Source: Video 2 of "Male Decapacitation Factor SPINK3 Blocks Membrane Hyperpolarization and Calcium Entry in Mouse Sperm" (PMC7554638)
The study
The authors add recombinant SPINK3, a small protein secreted mainly by the seminal vesicles, to mouse sperm from the cauda epididymis and test what it does to capacitation, the changes by which sperm become able to fertilize.

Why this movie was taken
It is the SPINK3-treated member of a pair; Movie S1 is without SPINK3. Non-capacitated sperm were loaded with the calcium dye Fluo-3 AM, incubated with 13 µM SPINK3 for 15 min at 37°C, then stuck by the head to laminin-coated slides in medium with bicarbonate. Single-channel confocal imaging at 400x, one panel, shown in pseudocolor for calcium signal. Basal signal was recorded for about 10 s, then BSA (3 mg/ml) was added as the stimulus. The ionophore A23187 (10 µM), labelled in the frames, was added later to identify responsive cells. The printed clock runs from 0 to 598 s. The scale is not given. The authors measured signal in the heads of sperm with beating flagella.

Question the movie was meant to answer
How does the calcium signal of individual SPINK3-treated sperm behave over time, before and after BSA and then A23187?

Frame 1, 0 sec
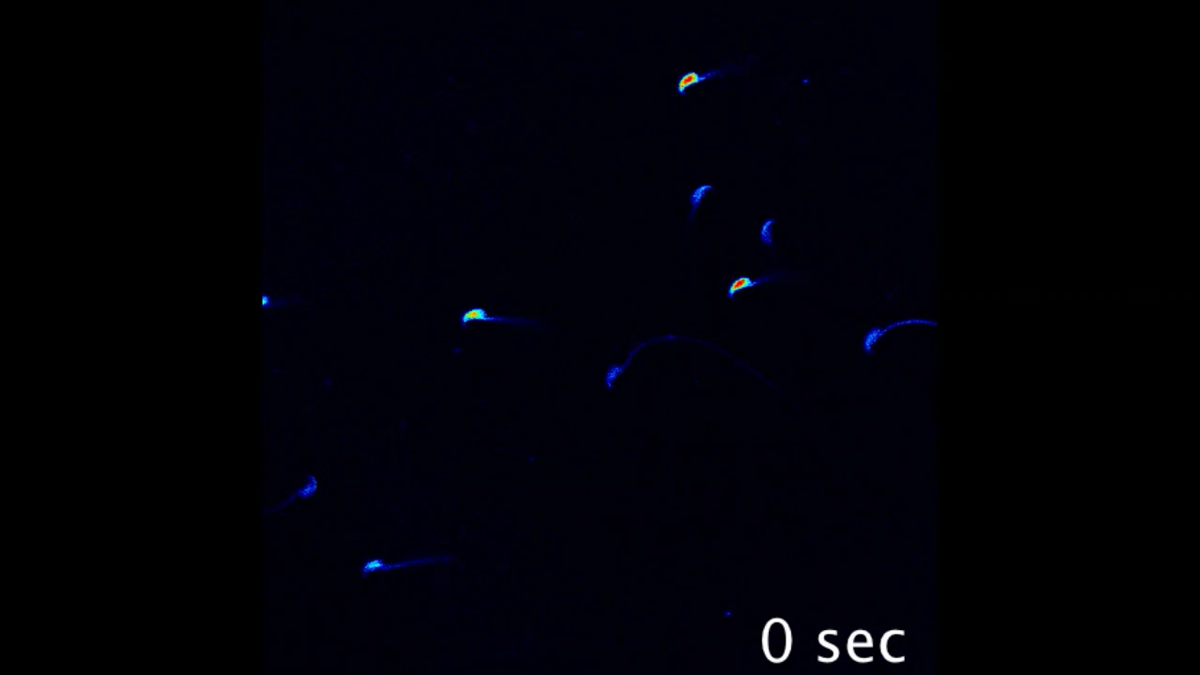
These are mouse sperm held by their hooked heads on laminin, their flagella partly free, with Fluo-3 reporting cytosolic calcium. In mouse sperm generally, bicarbonate stimulates soluble adenylyl cyclase and cAMP/PKA signalling, while albumin draws cholesterol from the plasma membrane. Calcium enters largely through CatSper channels in the flagellum's principal piece, and the rise can spread to the head, perhaps helped by stores at the neck; plasma-membrane pumps export it again. SPINK3 is known from other work as a decapacitation factor that limits calcium uptake. The experiment asks whether sperm pre-exposed to it still raise head calcium when BSA arrives, and A23187, which carries calcium across membranes directly, will then show which cells can respond.

Before any stimulus, the population is already uneven: of about ten sperm, two heads give a very strong signal, one a fairly strong one, and most are weak, with flagella fainter still. The strong heads may hold higher resting calcium, but Fluo-3 is a single-wavelength dye, so unequal loading could look the same; each cell must be judged against its own baseline. Some flagella fade into a blur and others are sharply arched, but a single frame cannot show which are beating.

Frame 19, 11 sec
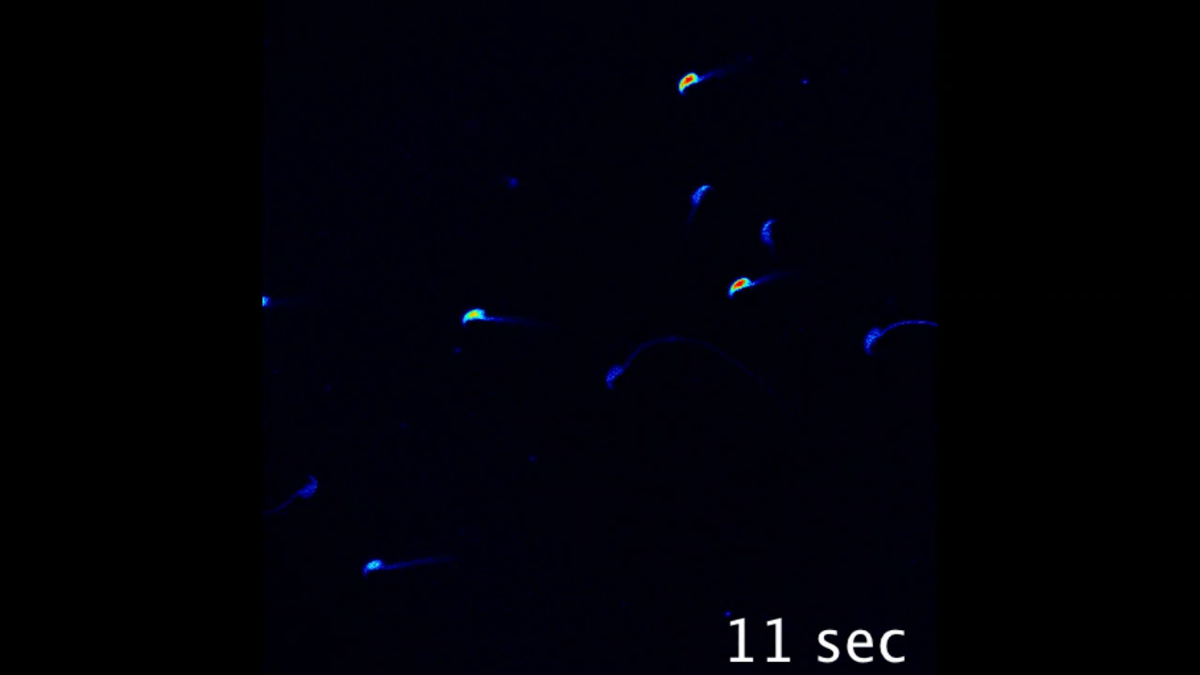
The sperm hold nearly steady resting calcium through the baseline: over 11 s each head keeps close to its own Fluo-3 level, with the two strongest staying strong and the weak ones weak, and no transient or spreading wave stands out from frame-to-frame flicker. At rest, calcium leak is presumably balanced by export through plasma-membrane pumps. The stable differences between cells fit either distinct resting calcium set-points or unequal dye loading, and this interval cannot separate them. BSA is due at about this time, so the lack of a rise says nothing yet about SPINK3: in other work wild-type mouse sperm heads respond to albumin within about 20 s (PMC2775032).

The arched flagella keep nearly the same curve throughout, so their proximal parts are probably not beating, and such cells may be poor candidates for the authors' motile-cell analysis. The flagella that fade away from the head could be beating or simply leaving the confocal plane.

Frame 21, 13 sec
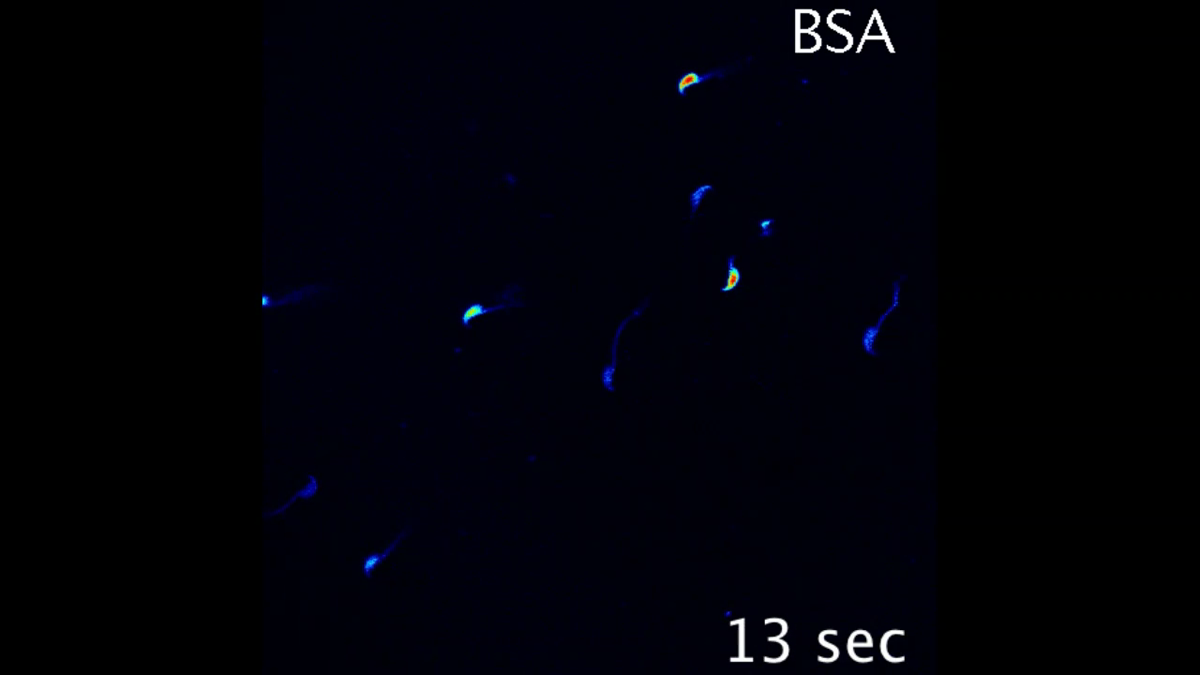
The sperm have just met BSA, and their first response is mechanical: several flagella swing the same way within about 2 s, including both arched ones, and some heads pivot on their laminin attachment. Independent beating would not align across separate cells, so the likely cause is fluid flow from the addition bending tails that are free beyond the head. These swings are therefore no evidence of activated motility, and they do not settle which cells were beating.

Head calcium has not visibly risen. The two strongest heads keep their Fluo-3 level, including the one that turned sharply, and the weak heads stay weak. One weak head beside it now shows a smaller, slightly stronger spot, but it probably tilted through the confocal plane, so this is not a convincing calcium rise. In the untreated companion movie most heads begin to rise only about 10 s after BSA is labelled, so two seconds is too early to judge SPINK3.

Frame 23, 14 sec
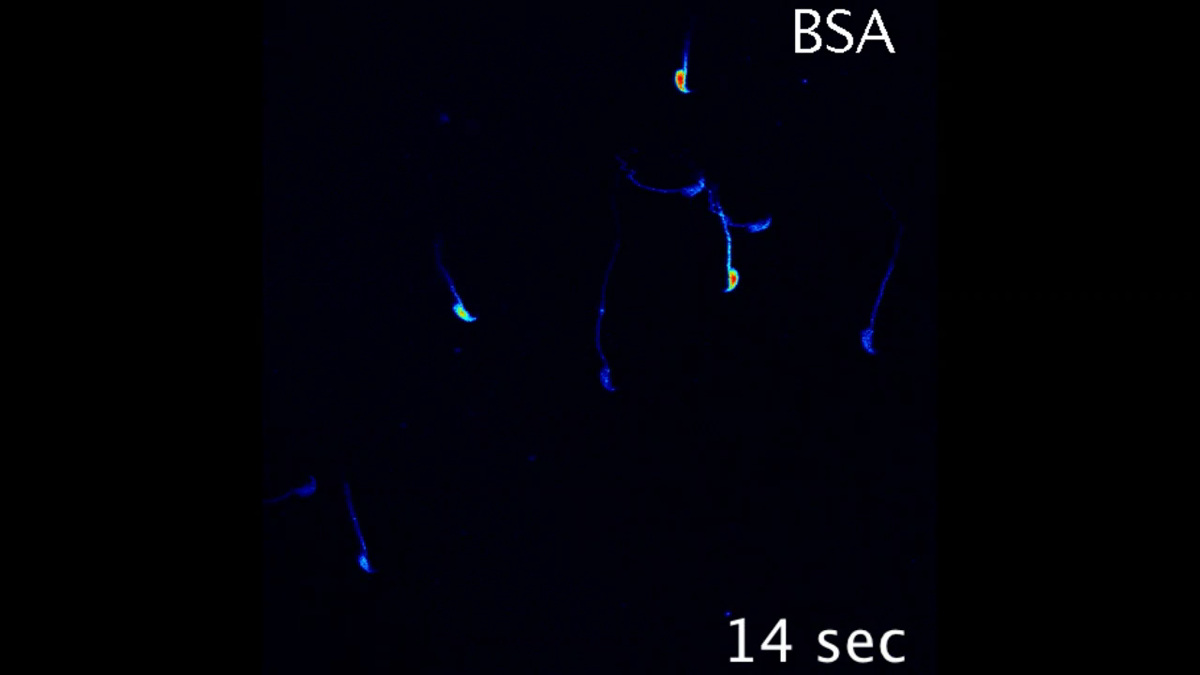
The sperm are still being pushed by the BSA addition rather than signalling. Within about 1 s, flagella that had pointed up and to the right swing upward or leftward, and several heads pivot with them on their laminin anchors. Such a shared change of direction fits shifting flow, though each cell's own beat could contribute. Jagged distal tails on two cells mean those tips moved during the scan, by beating or by flutter.

Head calcium has not risen: the strong heads hold their Fluo-3 level and the weak ones stay weak. The head that had shrunk to a stronger spot again shows a weak, elongated profile with its tail, which supports tilt rather than a calcium transient. Longer, stronger flagellar signal, clearest in one strong cell, probably reflects tails entering the confocal plane; CatSper entry cannot be excluded but isn't needed. One flagellum keeps a bright bead at about the same distance from its head, perhaps a cytoplasmic droplet near the midpiece end.

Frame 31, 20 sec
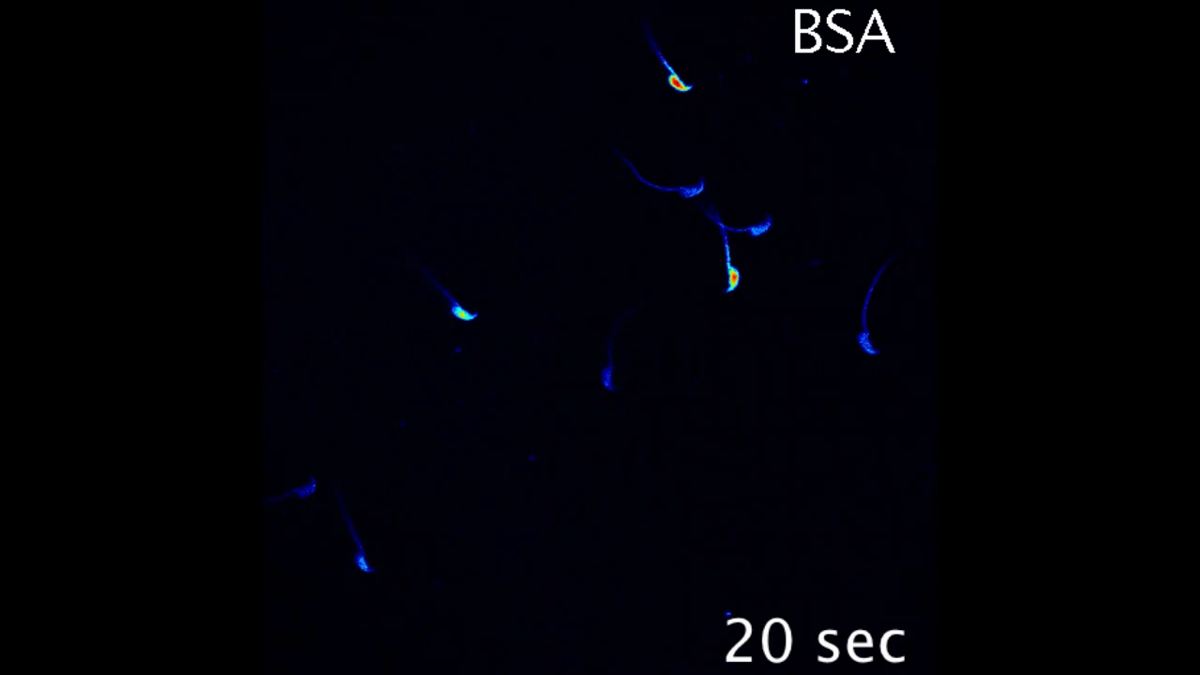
The sperm are settling after the BSA addition and show no shared calcium response yet. Most of the repositioning is over within about 2 s: the uppermost strong head pivots quickly and then keeps its new angle, and the arched flagella return to smooth curves. Tails that come to rest together suggest the flow has died away and the proximal flagella are held passively, by their own stiffness or by contact with the laminin. The jagged distal tails have also smoothed, so that earlier flutter was probably flow rather than sustained beating.

Most heads keep about their own Fluo-3 level. The arched weak sperm beside the strong cell is the possible exception: its head signal edges up while the head stays in place, a change still small enough to be focus. The central weak sperm loses most of its visible flagellum, bead included, while its head stays weak, so the tail probably left the confocal plane. The strong cell's flagellar signal also shortens again, which weakens the case for CatSper entry at 14 s. Untreated heads in the companion movie start rising about 10 s after BSA, so at about 7 s the other cells' silence cannot be credited to SPINK3.

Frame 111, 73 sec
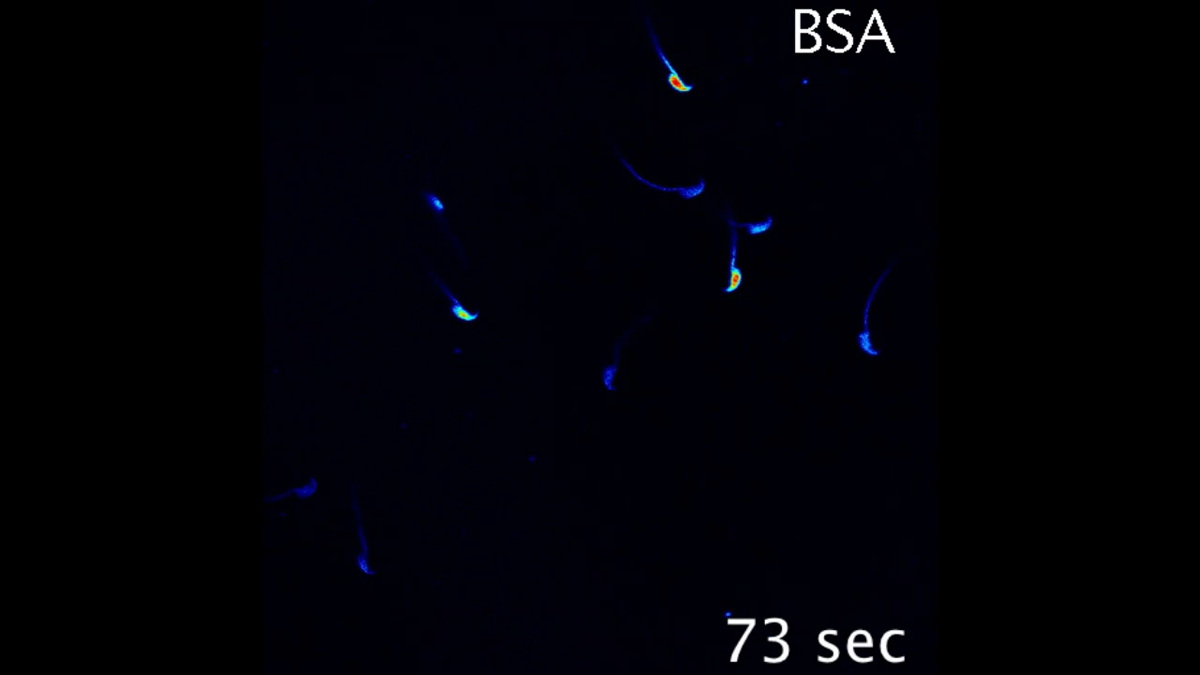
One SPINK3-treated sperm answers albumin with a small, brief calcium rise. The arched weak sperm beside a strong cell strengthens its head Fluo-3 signal from about 18-20 s to a peak at about 37-50 s, then starts to fall by 57 s, while the head keeps its position and angle. The head does not dim steadily as tilt out of focus would predict and its neighbours do not follow it, so this is probably a real transient, though slow focus drift may add to it. The arched sperm at the edge of the group also edges upward and stays there, too little to separate from focus.

Most heads show no rise. In the untreated companion movie 26 of 28 measured heads rise, half-maximal by about 20 s after BSA, and other work traces this early rise to CatSper entry that starts in the tail (PMC2775032). The near-silence here therefore fits SPINK3 restraining that entry, but poor viability could also explain it until the ionophore is added.

The lowest weak sperm instead loses about a third of its signal with little change of outline, perhaps through dye leak or calcium export. A new sperm appears near the fairly strong cell, faint by about 66 s and clear by 73 s. It probably sank into focus, so its brightening isn't a response.

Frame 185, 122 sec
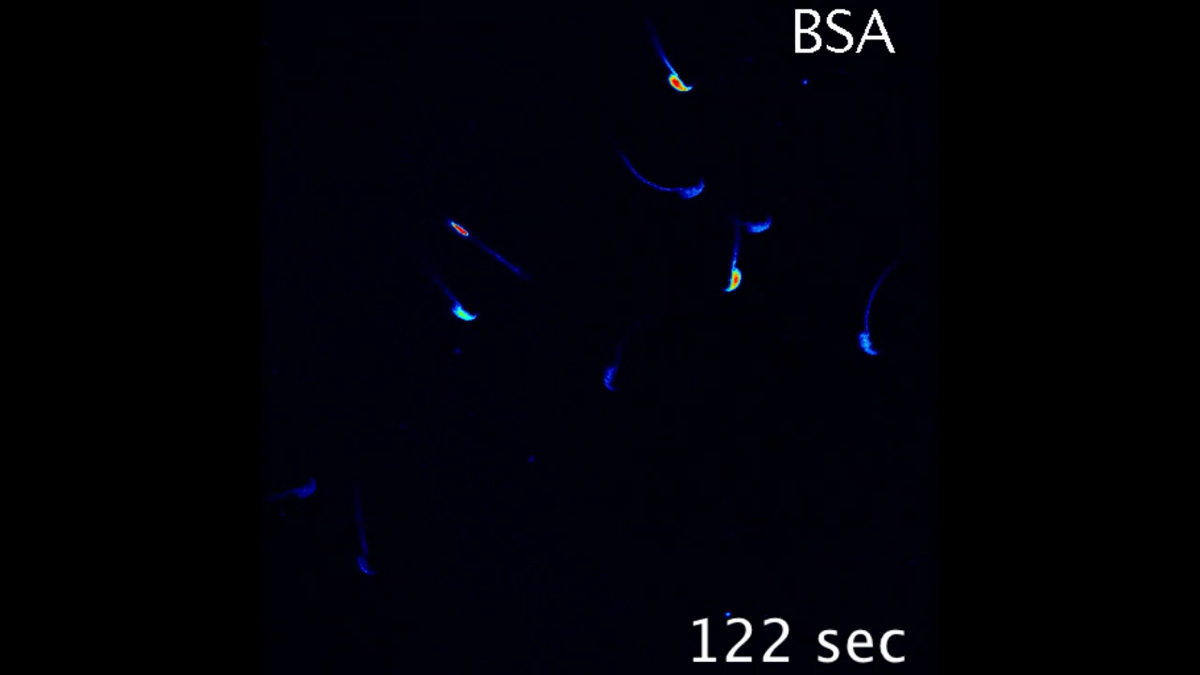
Most SPINK3-treated sperm that were attached from the start still show no calcium rise after almost two minutes of albumin: the two strongest heads hold their Fluo-3 level and no flagellum brightens ahead of its head. The arched weak sperm beside the strong cell continues its decline and is close to its resting level again by 122 s, so its earlier rise ended, as export overtaking a brief entry would produce. The lowest weak sperm keeps fading and has lost over half of its starting signal, and the fairly strong head dims slightly; dye leak, bleaching, small tilt or calcium export could each contribute.

The one striking rise belongs to the newcomer, which shifts position by 80 s, reaches a very strong head signal by about 90 s and then holds it. Its head and tail sharpen together as it brightens, so it is probably still settling into the focal plane. The head also looks like a narrow spindle without its hook, as a flat mouse sperm head would edge-on, which lengthens the light path through dye-filled cytoplasm. A real calcium rise cannot be excluded, but this cell has no in-focus baseline. Its straight flagellum swings slowly about the nearly fixed head, suggesting attachment and passive drift more than beating.

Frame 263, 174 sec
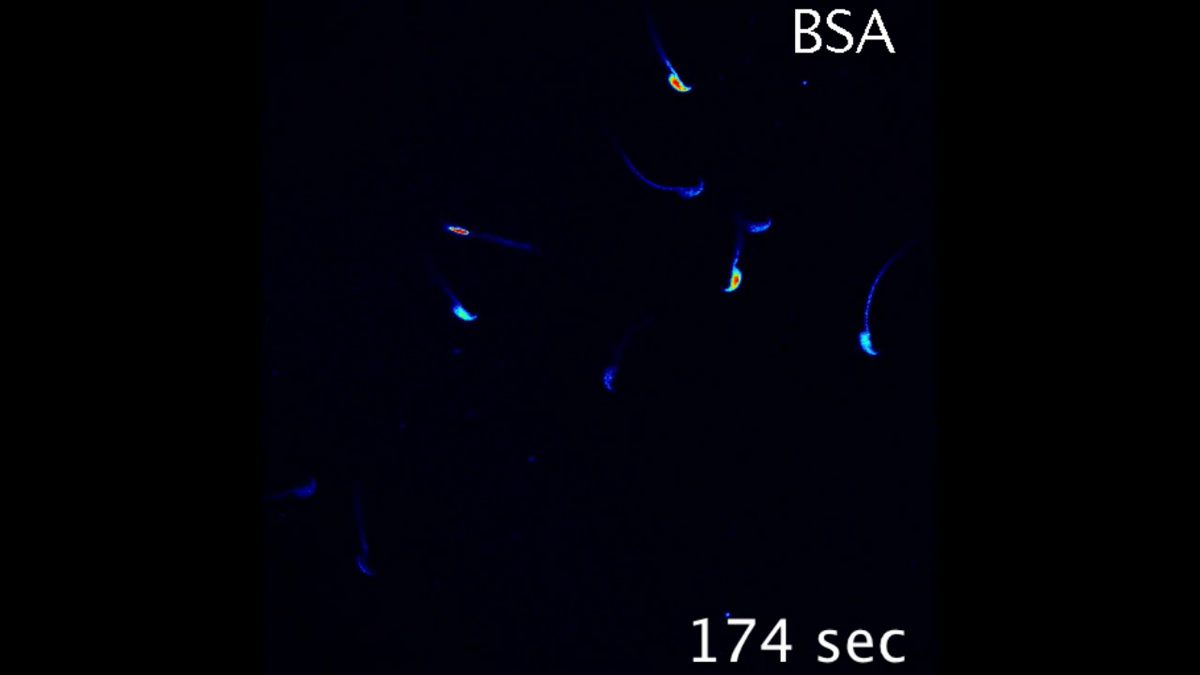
One SPINK3-treated sperm, the arched cell at the edge of the group, may now be raising its head calcium. Its Fluo-3 signal climbs gradually from weak to moderate, mostly after about 149 s, while the head stays attached and keeps its hook. The cell has an in-focus baseline, so this is a good candidate, but it starts more than two minutes after BSA, far later than the untreated heads' rise in the companion movie. In other work a minority of wild-type sperm show a second rise more than 2 min after albumin, and it also occurs without CATSPER1 (PMC2775032), so CatSper need not be the source. Its flagellum slowly swings outward and looks slightly stronger over the same period, so a small tilt could contribute, and no wave visibly runs from tail to head. A lasting rise would strengthen the case.

The other original cells show no rise: the two strongest heads nearly hold their level and the fairly strong one dims a little further. The newcomer keeps its strong head signal while head and tail rotate slowly together, more like pivoting on a loose attachment than beating.

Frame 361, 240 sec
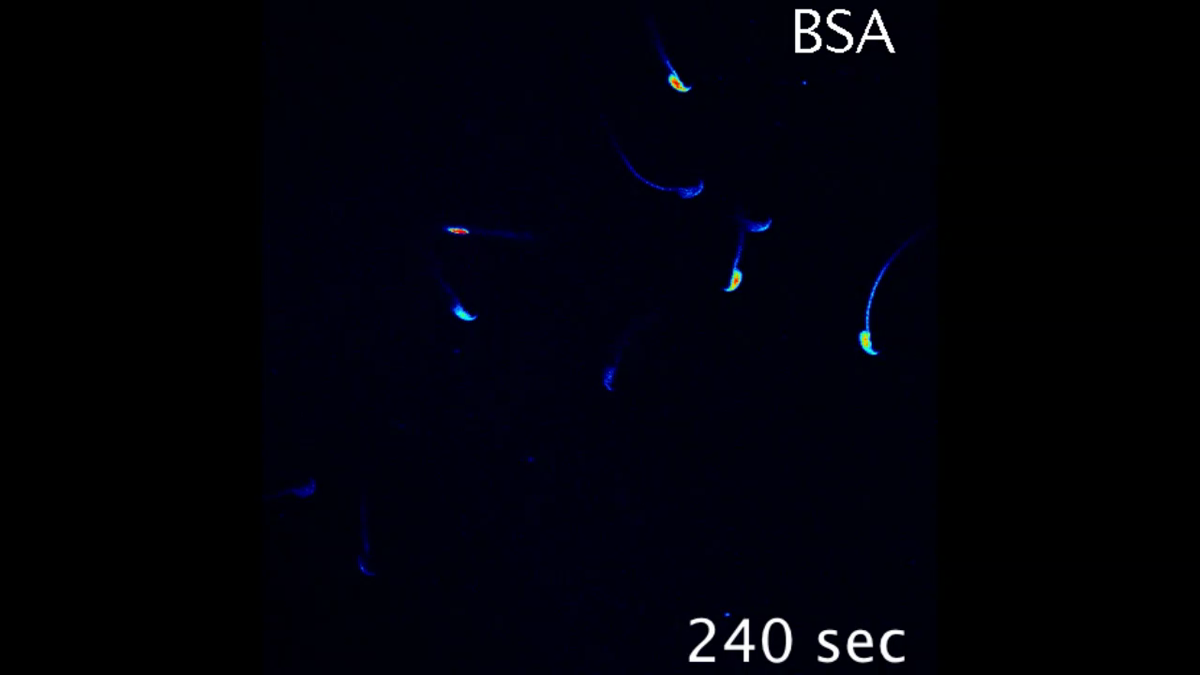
The arched sperm at the edge of the group is very probably raising its calcium in earnest. Its head Fluo-3 signal climbs from moderate to strong, fastest at about 185-210 s and more slowly to 240 s, and its flagellum strengthens along the same time course. The head keeps its hooked outline, and the signal goes on rising after the tail has largely finished swinging outward, so tilt alone, which I allowed for earlier, now explains less. The late, CATSPER1-independent second rise known from other work would fit its timing better than the fast CatSper response, but no source or tail-to-head wave is resolved. Since the flagellum shows no obvious beating, failing calcium export in a declining cell is also possible; retained dye suggests its membrane is still intact.

The other attached sperm show no comparable rise, so this is one cell's late response rather than a population effect, compatible with SPINK3 restraining most cells but not proof. A strong spindle that drifts steadily through the field between about 181 and 189 s, fading as it goes, is probably an unattached sperm head passing through focus.

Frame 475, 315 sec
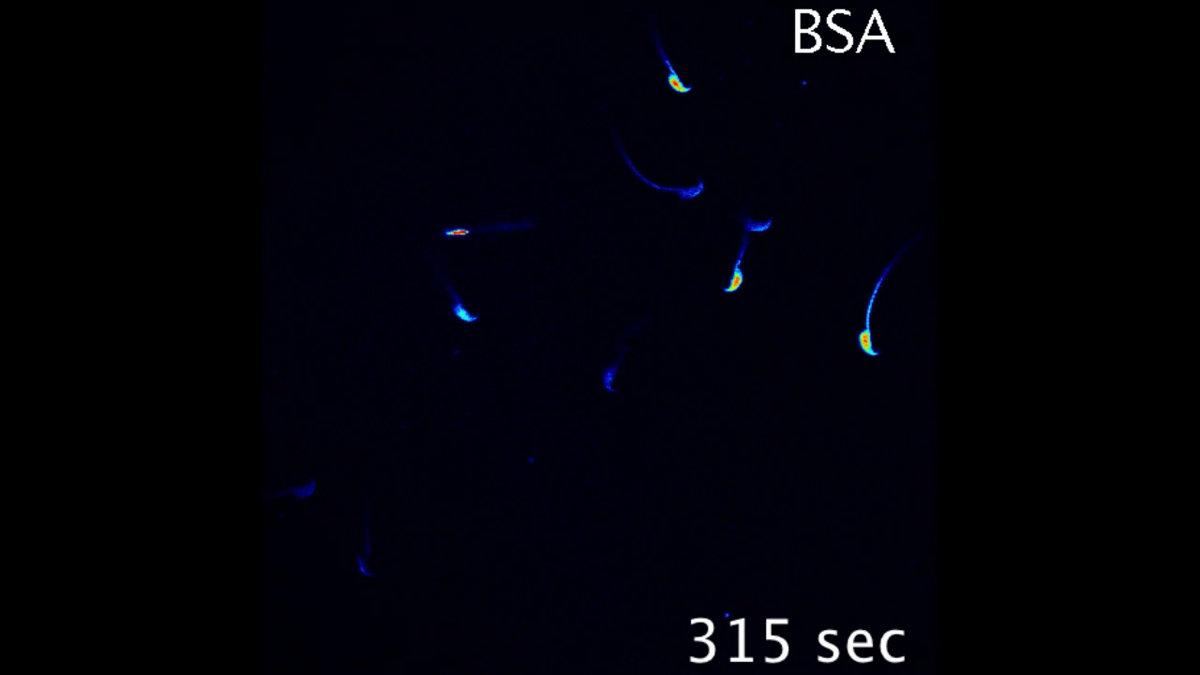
The arched sperm at the edge of the group appears to have reached a new, higher calcium level rather than fired a transient. Its head Fluo-3 signal stays strong for the full 75 s and gains only slightly, much less than it climbed before 240 s. Its flagellum swings back a little near the end without the head dimming, which further weakens tilt as the explanation. Calcium entry is probably now nearly matched by export, although Fluo-3 nearing saturation could also flatten the curve. The plateau cannot distinguish a late albumin response from failing calcium control.

The other attached sperm still show no rise after about five minutes of albumin. The two strongest heads and the fairly strong one dim a little while the weak ones stay weak; bleaching, dye leak or slow focus drift could cause this as well as calcium export. The newcomer's tail swings across between about 290 and 303 s while its head keeps its strong signal, so this looks like passive drift rather than beating or calcium signalling. Whether the quiet cells are restrained by SPINK3 or simply unable to respond awaits A23187.

